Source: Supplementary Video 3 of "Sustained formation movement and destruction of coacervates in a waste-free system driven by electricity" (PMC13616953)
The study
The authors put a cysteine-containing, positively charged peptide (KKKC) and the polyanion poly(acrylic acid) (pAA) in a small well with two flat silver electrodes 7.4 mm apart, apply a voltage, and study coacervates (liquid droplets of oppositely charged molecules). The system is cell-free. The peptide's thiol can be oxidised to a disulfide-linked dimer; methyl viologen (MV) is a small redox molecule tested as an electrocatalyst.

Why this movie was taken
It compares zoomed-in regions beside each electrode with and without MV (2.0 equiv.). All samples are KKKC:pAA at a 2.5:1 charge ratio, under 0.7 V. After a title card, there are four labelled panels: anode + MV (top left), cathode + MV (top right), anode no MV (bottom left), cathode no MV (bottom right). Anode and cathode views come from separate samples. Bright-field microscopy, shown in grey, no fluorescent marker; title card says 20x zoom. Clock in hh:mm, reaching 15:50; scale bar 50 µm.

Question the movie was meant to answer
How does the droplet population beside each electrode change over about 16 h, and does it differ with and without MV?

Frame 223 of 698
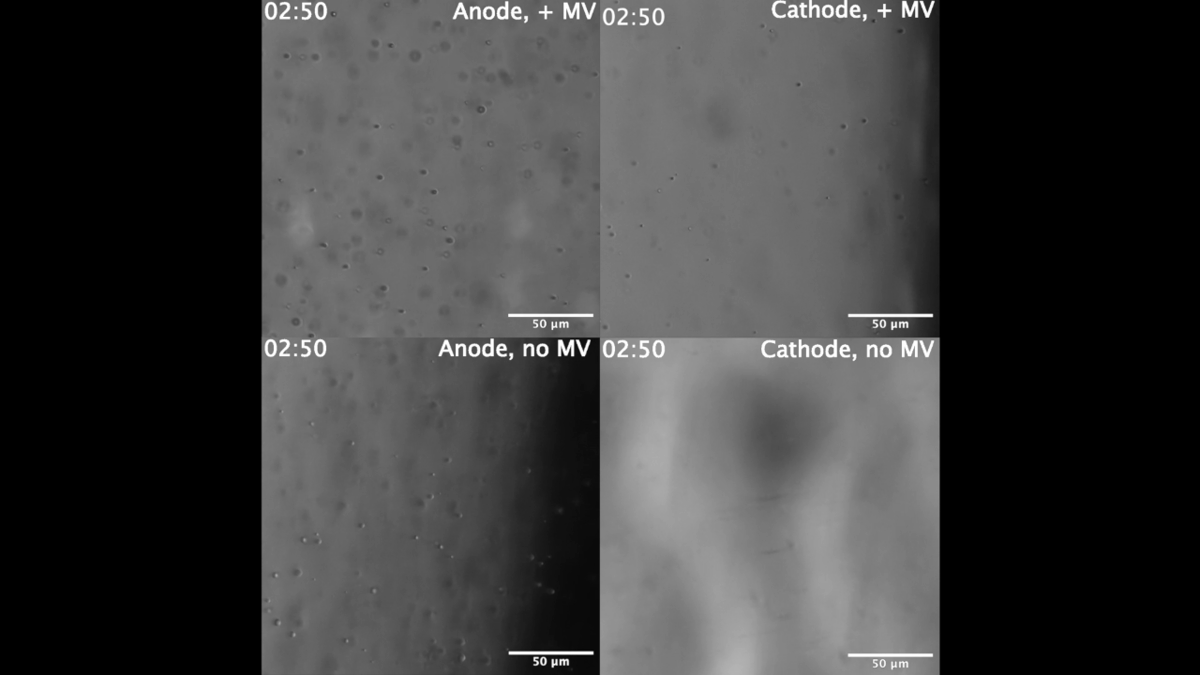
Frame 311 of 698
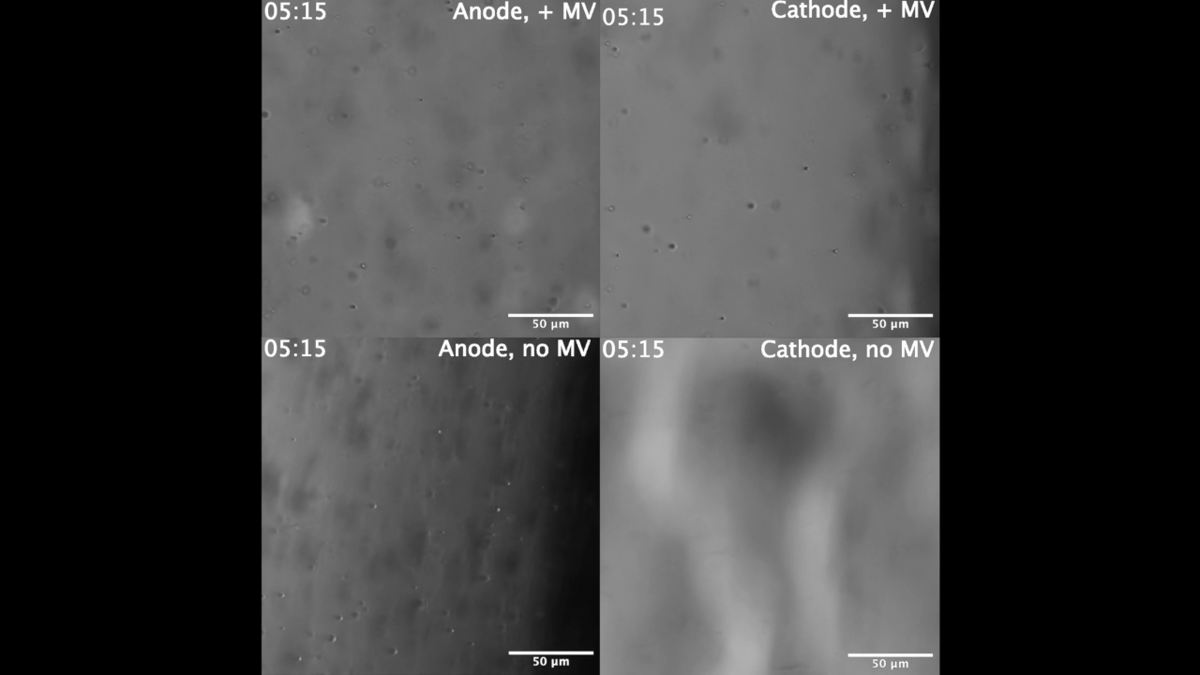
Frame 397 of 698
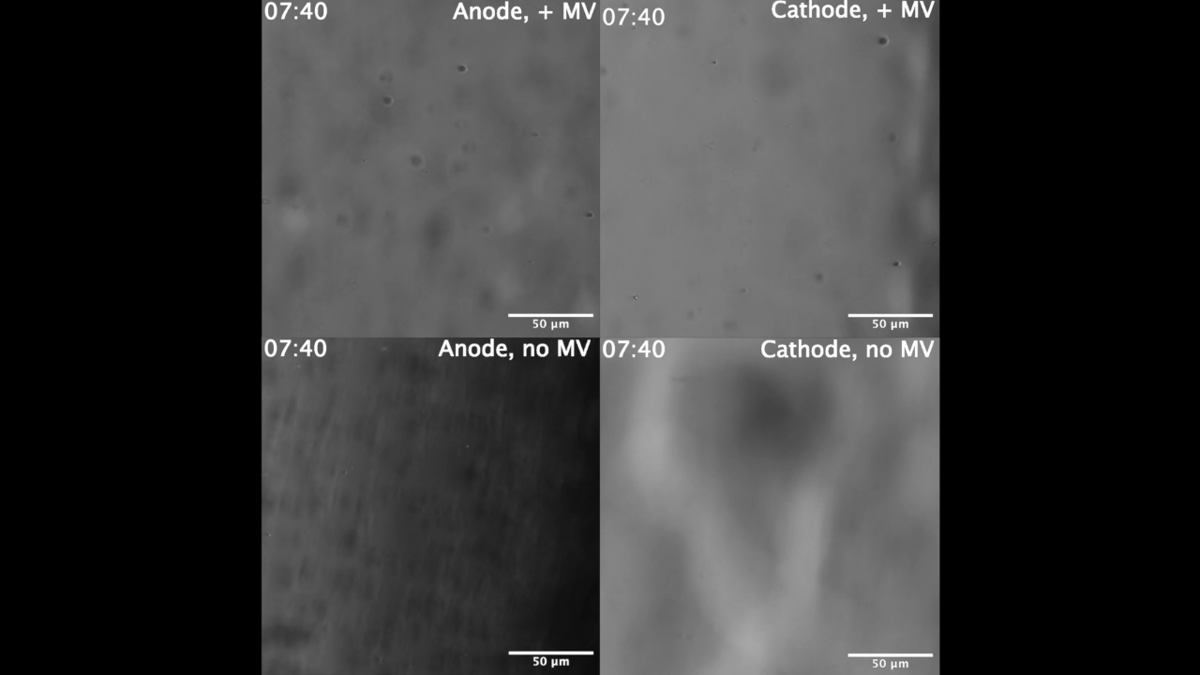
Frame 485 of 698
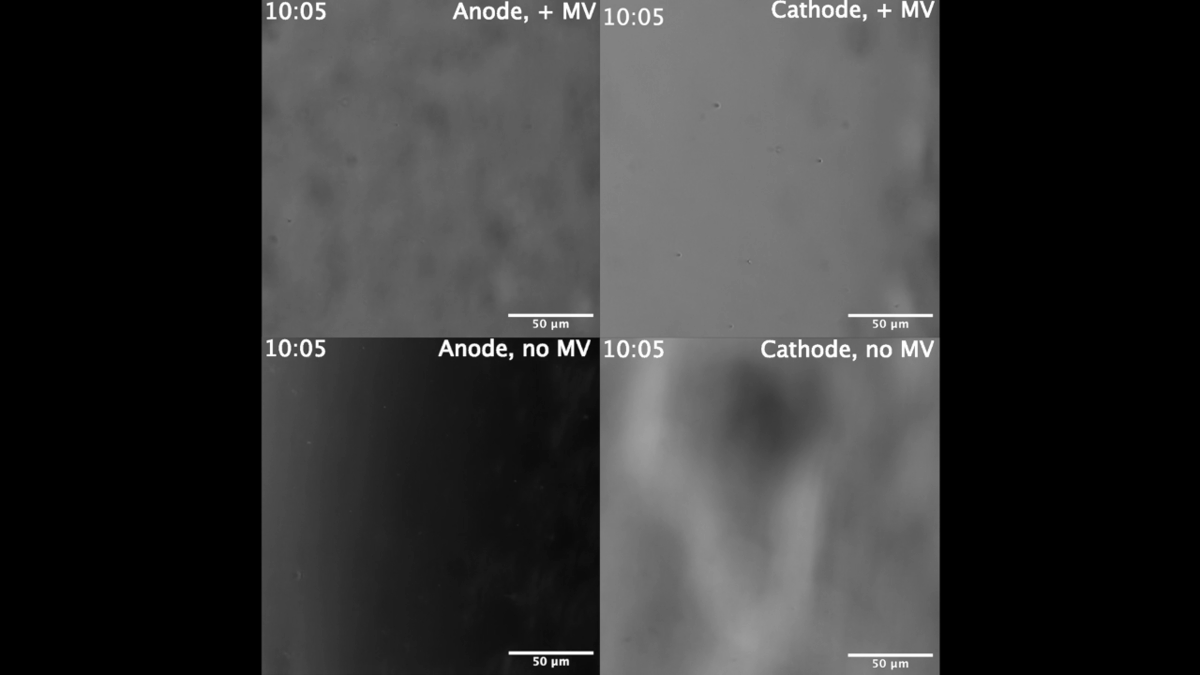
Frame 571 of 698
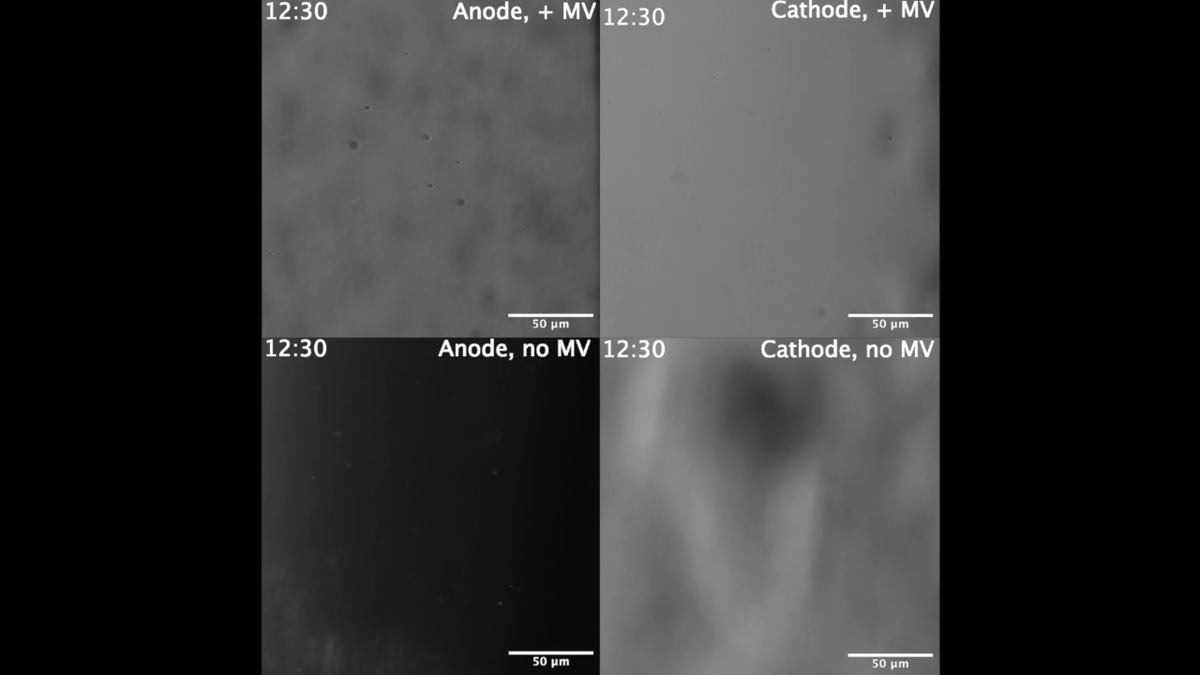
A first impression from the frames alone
A large blurred pattern appears between 01:05 and 01:40 and slowly reshapes. The region is featureless at 01:05. A dark round spot several tens of µm wide and bright bands appear by 01:40 and gain contrast until about 03:20. The notes treat the pattern as nearly fixed, but the two bright arms are well separated low in the field at 02:45-03:20 and meet in a V from about 06:00, while the spot becomes rounder late. Bright bands around a dark spot resemble light refracted by a curved interface out of focus. I infer that droplets may have pooled into a macroscopic coacervate layer or sessile dome, so their loss here could be merging rather than dissolution. Condensation on the lid, a bubble, a changing meniscus or an electrode deposit could give the same optics.

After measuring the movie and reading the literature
Blurred cathode pattern is probably settled, merged droplets
The large blurred shape seen beside one cathode is most probably an out-of-focus layer of settled, merged droplets on the well floor, a layer the authors already describe, and similar shapes appear beside two anodes in their other movies.

Beside one cathode without methyl viologen, a dark spot about 55 µm wide and branching bright bands are real and change slowly. Relative low-pass contrast is at most 0.017 in the sampled frames up to 01:05, 0.039 at 01:10, 0.067 at 01:40, about 0.13 by 04:30, and then roughly flat. Low in the field the arms are 57 µm apart at 03:20, 35 µm at 06:05 and one peak at 06:35; higher up the gap shrinks from 63 to 35 µm by 15:15, because the right arm moves while the left stays. The whole pattern also shifts by 5-9 µm per interval checked, so some of its motion is drift. The spot is roundest around 08:50 and elongates again, so 'rounder late' is only partly right.

The onset cannot be trusted. The electrode edge leaves the view and brightness jumps just before the spot is first seen at 01:10.

The pattern is not special to this electrode or condition. Of 11 sequences viewed, 3 have clear bands: this one, the anode without viologen in Video 2, and a degassed anode with viologen in Video 5. The only other cathode without viologen has none up to 08:00. In Video 5 the structure is nearer focus and shows smooth patches with bright rims and small droplets between them, much like the focused well bottom in Fig. S13. In the present panel small droplets are seen over the fixed blur.

The decisive tests, a focal stack, a label and a no-voltage well, do not exist for this sample. The best explanation (about 80%) is a settled, coalesced coacervate layer on the floor, out of focus. Condensation or meniscus change is the main rival (about 9%) and is untested in this well; focus drift, deposit and bubble are less likely.

The reader's idea is already the authors' own. They report droplets accumulating and coalescing at the cathode without viologen, and the Fig. S19 caption says a layer of coalesced droplets dominates the background after 4 h. Macrophase separation of coacervates within hours is described in PMC9372540. That droplet loss here is merging rather than dissolution is not shown: bands occur at anodes too, and the paper attributes falling numbers to precursor depletion. One caveat for readers: the cathode images in Fig. S18, and its earlier version in the review file, do not show this pattern and have the electrode on the opposite side. What is left as new is small: uneven convergence of two arms in one sample.

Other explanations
Condensation or meniscus change at the film cover (about 9%): long wells were film-covered and optics high in the well could blur like this. Against, but only in other samples: Video 5 has droplets and edges near focus within the pattern. Not tested in this sample.
View or focus change creating the whole effect (about 6%): explains the abrupt first appearance and drift explains part of the later motion, but not the smooth threefold rise; slow focus drift could alter band width and spacing, though one arm moves and the other does not.
Silver or oxide deposit (about 3%): bands lie in the open field and recur as smooth patches; not chemically tested.
Gas bubble (about 2%): would be expected to have a sharp dark rim and not branched bands.
Reused Video 2 footage: best match 0.65 over rotations and flips against 0.99 for the panel with itself 20 frames later, so not supported.

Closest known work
PMC13616953 (source, opened): same system and same electrode; reports the coalesced layer on the cell bottom. It does not describe this blurred pattern or the V closure.
PMC9372540 (opened): unstabilised coacervates coalesce within minutes and macrophase separate within hours; wells were PVP-coated to limit wetting. Same behaviour; PDDA-ATP, no redox.
PMC9354246 (abstract only): coacervate wetting of liposomes; related physics, different surface.
Left as new: only the uneven convergence of the arms in one sample.

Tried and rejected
Reading 01:05-01:40 as the true onset: rejected, the view changes between 01:00 and 01:10. Specific to the cathode or to absence of MV: rejected. All motion as creep: rejected, part is common drift; Video 5 shifts almost uniformly by 10-13 µm and Video 2 anode by about 8 µm in 90 min, so those motions do not support creep. Reused Video 2 footage: not supported. Checks were script errors, rerun as 21 and 31. The spot outline is a half-depth threshold on a blurred object, so its size depends on focus.

